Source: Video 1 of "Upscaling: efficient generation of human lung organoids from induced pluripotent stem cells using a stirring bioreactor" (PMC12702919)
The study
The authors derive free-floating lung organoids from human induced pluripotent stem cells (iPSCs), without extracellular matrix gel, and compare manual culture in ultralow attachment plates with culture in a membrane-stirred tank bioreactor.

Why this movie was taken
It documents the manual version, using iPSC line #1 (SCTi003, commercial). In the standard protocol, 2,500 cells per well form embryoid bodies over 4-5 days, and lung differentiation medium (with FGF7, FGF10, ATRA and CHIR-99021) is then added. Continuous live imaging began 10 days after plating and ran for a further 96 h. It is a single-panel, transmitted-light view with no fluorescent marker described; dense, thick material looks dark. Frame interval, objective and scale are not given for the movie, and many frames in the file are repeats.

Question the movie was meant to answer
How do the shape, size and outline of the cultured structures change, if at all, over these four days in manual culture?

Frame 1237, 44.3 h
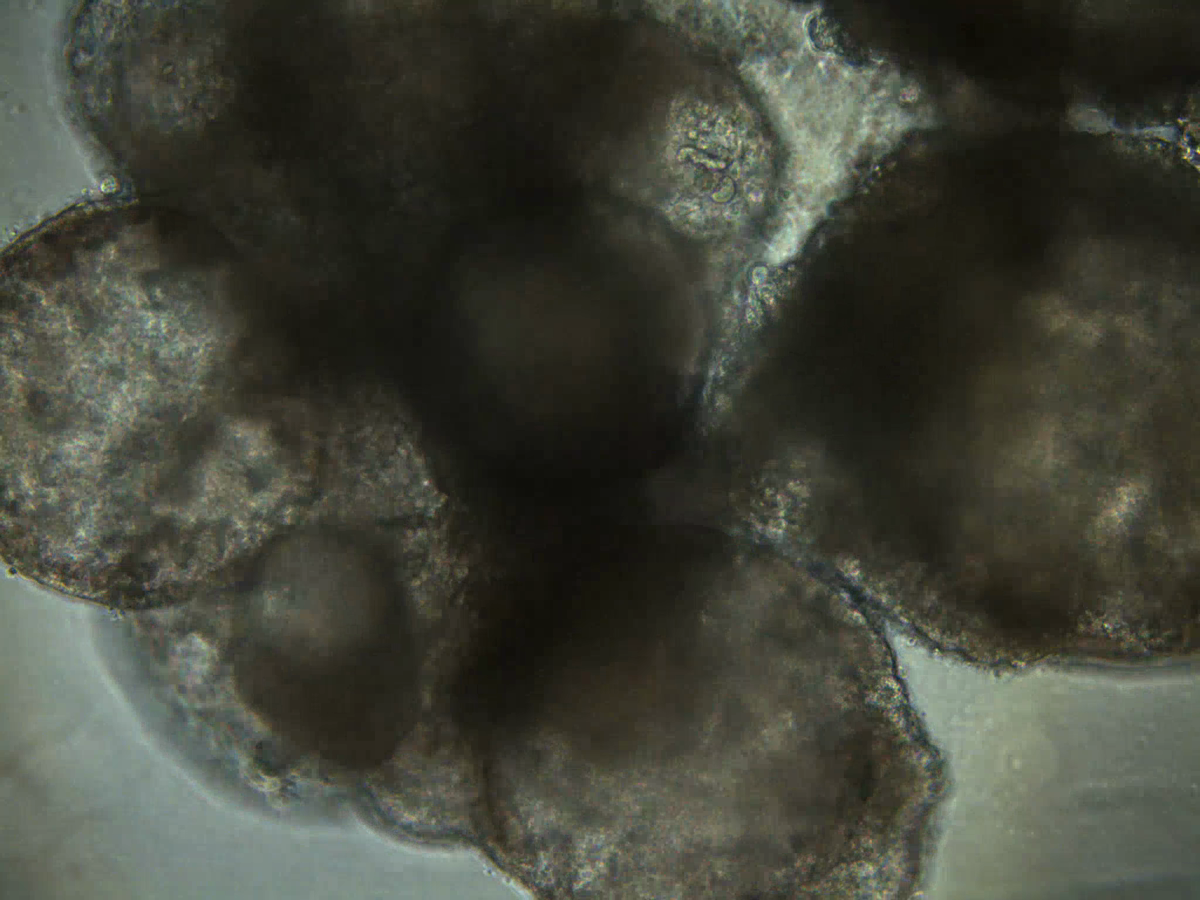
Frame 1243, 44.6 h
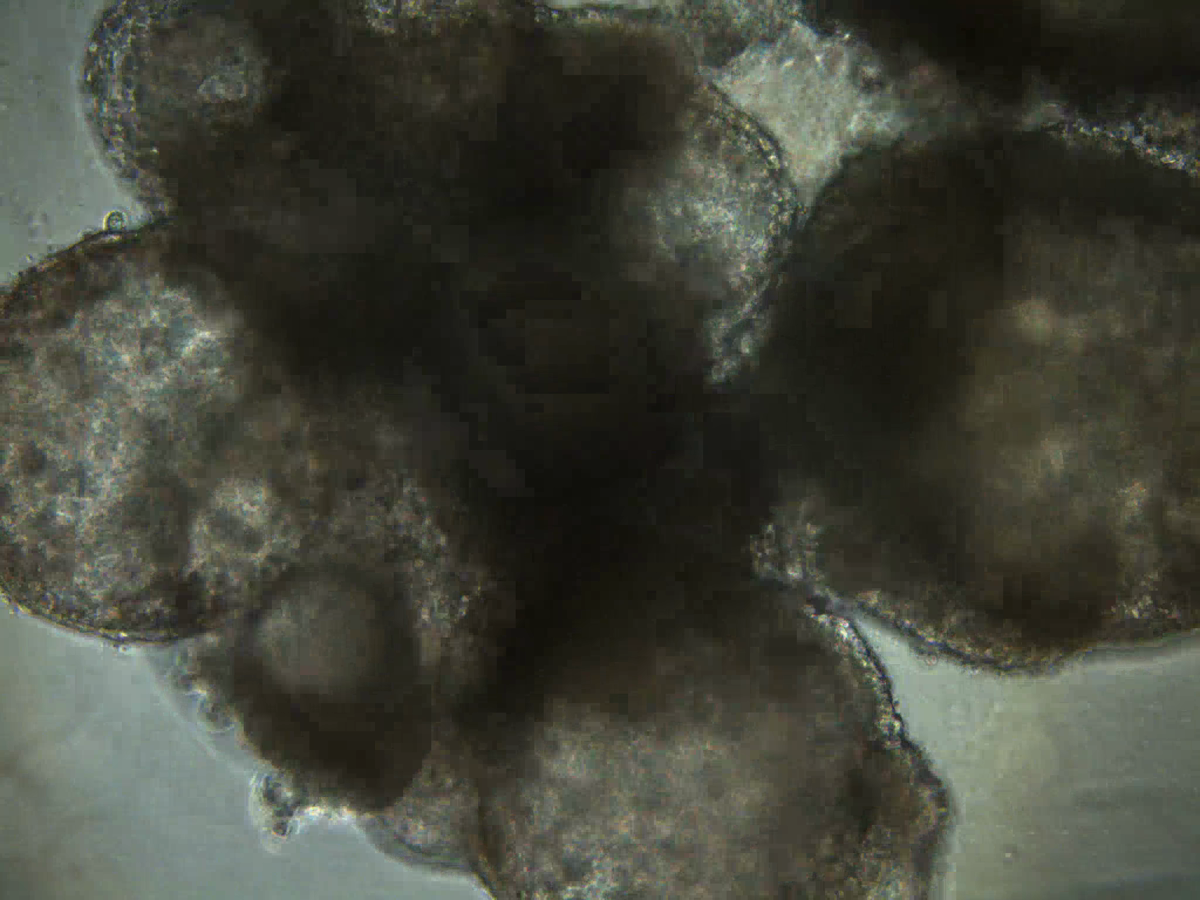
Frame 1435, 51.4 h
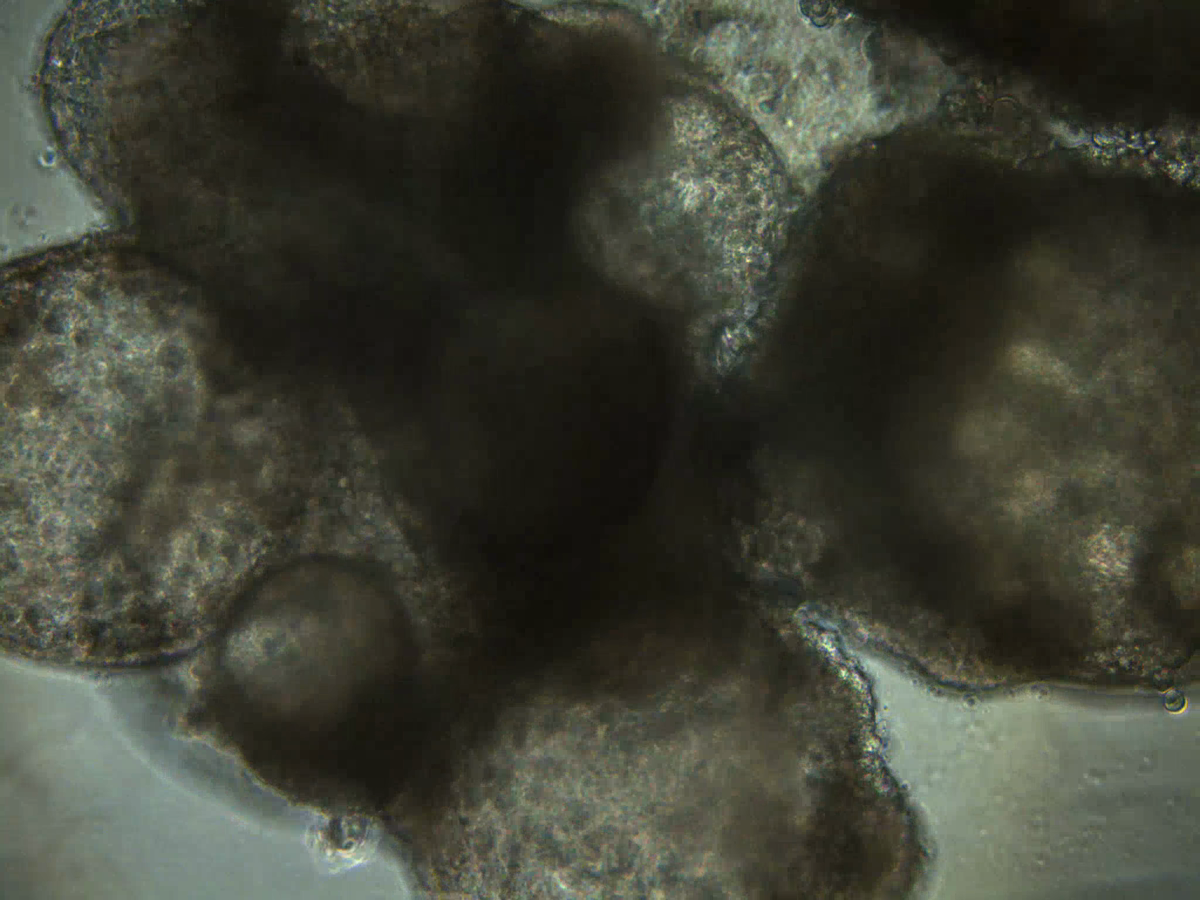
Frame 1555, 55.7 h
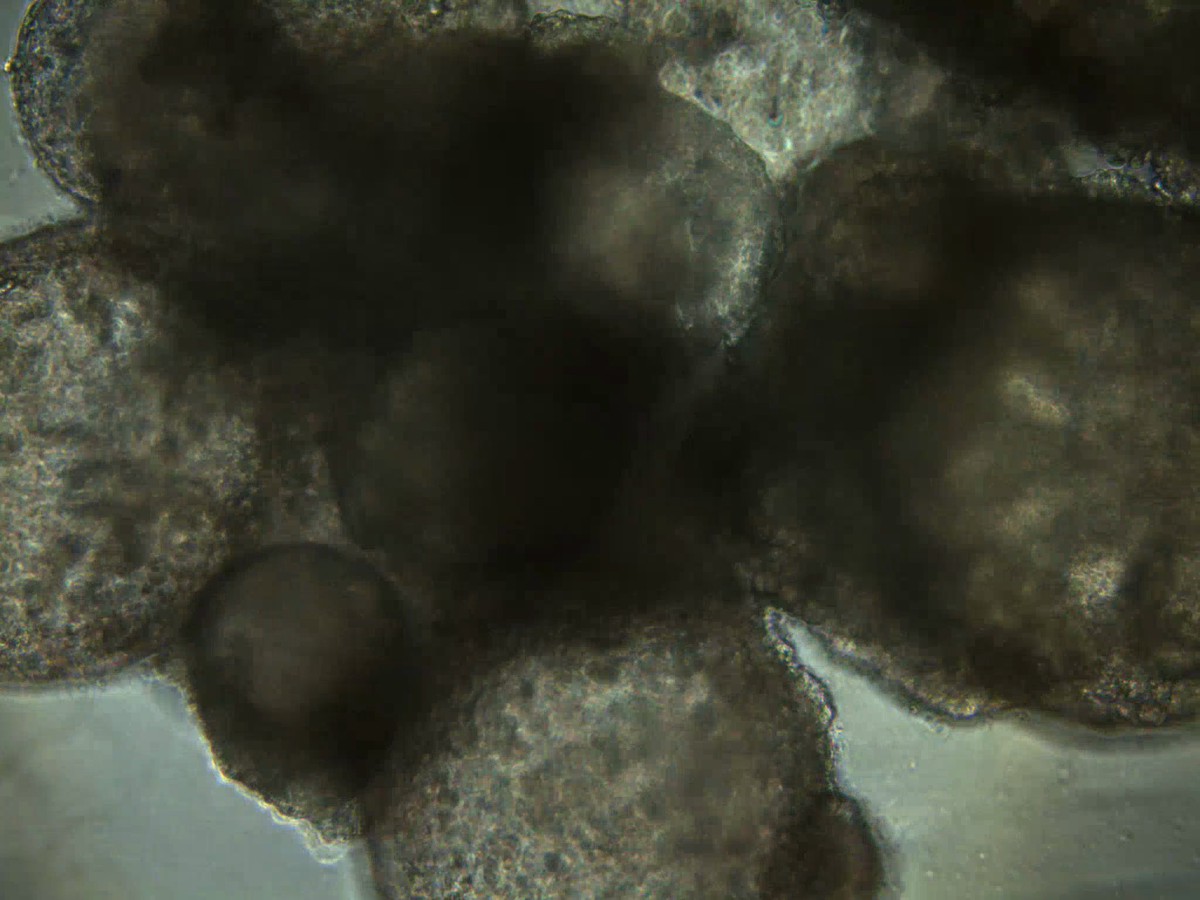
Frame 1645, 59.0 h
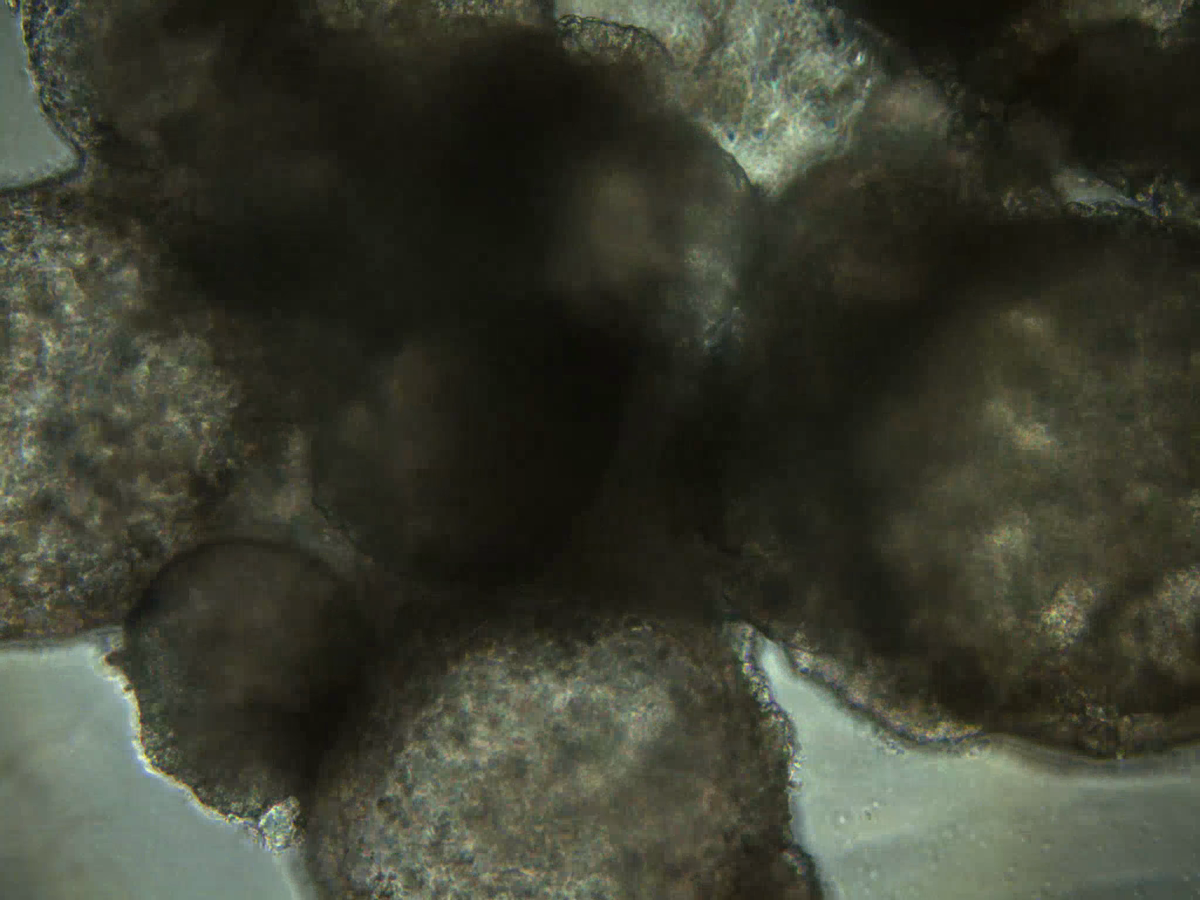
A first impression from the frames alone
One lobe fills slowly, collapses in steps, refills, then partly collapses again. Frames: the lobe turns pale and granular behind a taut rim by 68.6 h. It is small and almost uniformly dark at 70.0 h, regrows and is pale and full at 87.7-90.5 h, then shrinks again by 95.6 h. The dome and extension hardly move during the collapses. Known: fluid-secreting cysts in other organoids can inflate, suddenly collapse and inflate again. Inference: the epithelium secretes fluid, leaks under pressure and reseals, so a matrix-free lung organoid may behave as a pressure-relief oscillator. The background does not mention this, and sampling only endpoints would misread organoid size. Local tucking behind the dome remains possible.

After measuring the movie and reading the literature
Lung organoid bubble shrinks, regrows, then shrinks again
In a four-day movie, one bubble-like lobe of a lab-grown human lung organoid loses over a quarter of its outline area within about an hour, regrows over about 20 hours and shrinks again, probably because a fluid-filled cavity empties and refills, although the fluid and any leak were not seen.

The tests that would settle the cause (3D volume, a tracer, drug or osmotic perturbation, logged medium changes) cannot be run here. What is seen is change in outline, position and brightness; secretion, pressure, rupture and resealing are inferred.

In one lobe there are two abrupt drops and one regrowth. At 69.1 h the lobe is round and pale. Within one interval, about 21 min, it becomes smaller and darker, and it shrinks further over the next hour. Hand-outlined area falls from 49,400 to 34,900 px, ratio 0.71 (0.62-0.81), then rises 1.9-fold by 90.2 h. After a slow decline it drops from 53,600 to 38,900 px at 95.2-95.8 h, just before the file ends. Kymographs show the sawtooth.

Does the lobe only slide? It does move, up to about 146 px toward the main mass and back. In drop 1, pixels that stay inside the lobe over open background darken from 76 to 54 and 59, which overlap alone does not explain. In drop 2 the same test shows no darkening, 77 to 81 and 83, so drop 2 may owe more to retraction. Neither drop matches a field-wide flow or sharpness jump, though background is less steady near drop 2.

Of seven lobes followed in two movies, three show an abrupt drop: this lobe, the upper-right cyst between frames 1121 and 1131 with still surroundings, and the left dome of the second cell line near 43 h. Two of these three are seen to regrow, and one drops twice. The other four show no scored abrupt drop, but some leave the field. The second-line drop shares its frame number with a field-wide jump in the main movie, so disturbance may have caused it.

I favour a fluid-filled lobe that empties fast and refills, 0.65, with less confidence for drop 2. 'Pressure-relief oscillator' is not supported: there is one full cycle, and the lobe was larger before the second drop than before the first.

The paper uses the movie only for budding and branching. Figure 1 shows end-point cavities, and Figure 4 markers only. The nearest known work is PMC7903752, which measured and modelled sudden collapse and re-expansion in pancreas and cholangiocarcinoma organoids. Hydra spheroids do likewise (PMC8664257), and iPSC lung organoids swell with forskolin (PMC10094586). What remains new is the setting, one lobe of a matrix-free lung organoid. The practical point is modest: a single image may mistake filling state for growth.

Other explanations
1) Retraction, rotation or sinking behind the main mass at constant volume: 0.2 overall, higher for drop 2. FOR: centre shift and return; no darkening in drop 2; a dense half that could rotate into view. AGAINST: a nearly complete rim stays visible and is smaller at both drops; same-pixel darkening in drop 1. A partial contribution is certain.
2) Handling, medium change or refocus: 0.08. FOR: complete medium changes on alternate days, times not given; many field-wide jumps, some at frame numbers shared by both movies, including 1206 and 2256; main-movie background jumps at 1946 and 2666. AGAINST: no field-wide flow jump or sharpness jump at 1936 or 2666. Background patches change by under 1 grey level at 1936-1946; near drop 2 they are less steady (up to 4.2 at 2656, 2.7 at 2666). A medium or osmotic trigger is not excluded.
3) Active contraction of the wall by mesenchymal cells: 0.04. SMA-positive cells are common in manual organoids (Figure 4A); their position in this lobe is unknown.
4) Fluid shunted to a connected hidden cavity: 0.03. No sudden expansion of a neighbour was seen.

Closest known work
Nearest: PMC7903752 (opened). Pancreas and cholangiocarcinoma organoids inflate, suddenly collapse to about initial size and expand again; 'size oscillation' is measured and modelled as secretion, critical pressure, rupture and outflow. Same: slow gain, sudden loss, regain. Differs: other organ, whole organoids with 3D volume data. Left as new here: the pattern in one lobe of a matrix-free multilobed human lung organoid, without volume or scale.
PMC8664257 (opened): Hydra spheroids inflate osmotically, rupture, deflate and repeat; different organism and drive.
PMC10094586 (opened): healthy iPSC airway and lung organoids swell 2.4- and 5.7-fold by 24 h with forskolin, F508del lines not significantly. Supports secretion in this tissue type; no collapse cycle in the passages found.
PMC12390842 (opened): brain organoid lumens expand, fuse and lose volume; no abrupt collapse and refilling in the passages found.
PMC12807866, PMC12238380 (abstract openings only): lumen pressure and permeability in other epithelia.
Searches aimed at lung organoids found no such report; they cover titles and abstracts only.

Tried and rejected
Came out against my reading: same-pixel darkening absent in drop 2; small-patch darkening in drop 1 weaker when compared with frame 1916; lobe larger before drop 2; neighbour motion raised around the small steps at 2606 and 2646-2656; Video2 drop shares frame 1206 with a main-movie jump.
Rejected: sharpness or field-wide flow jumps as the explanation of the two drops; Video2 drop at 2256; slow retreat of Video2's right dome, which drifts out of the field; tile-flow peaks in dark parts of Video2, nothing by eye. Not scored: shape of the first filling; fate of the upper-right cyst after the 1241 refocus.

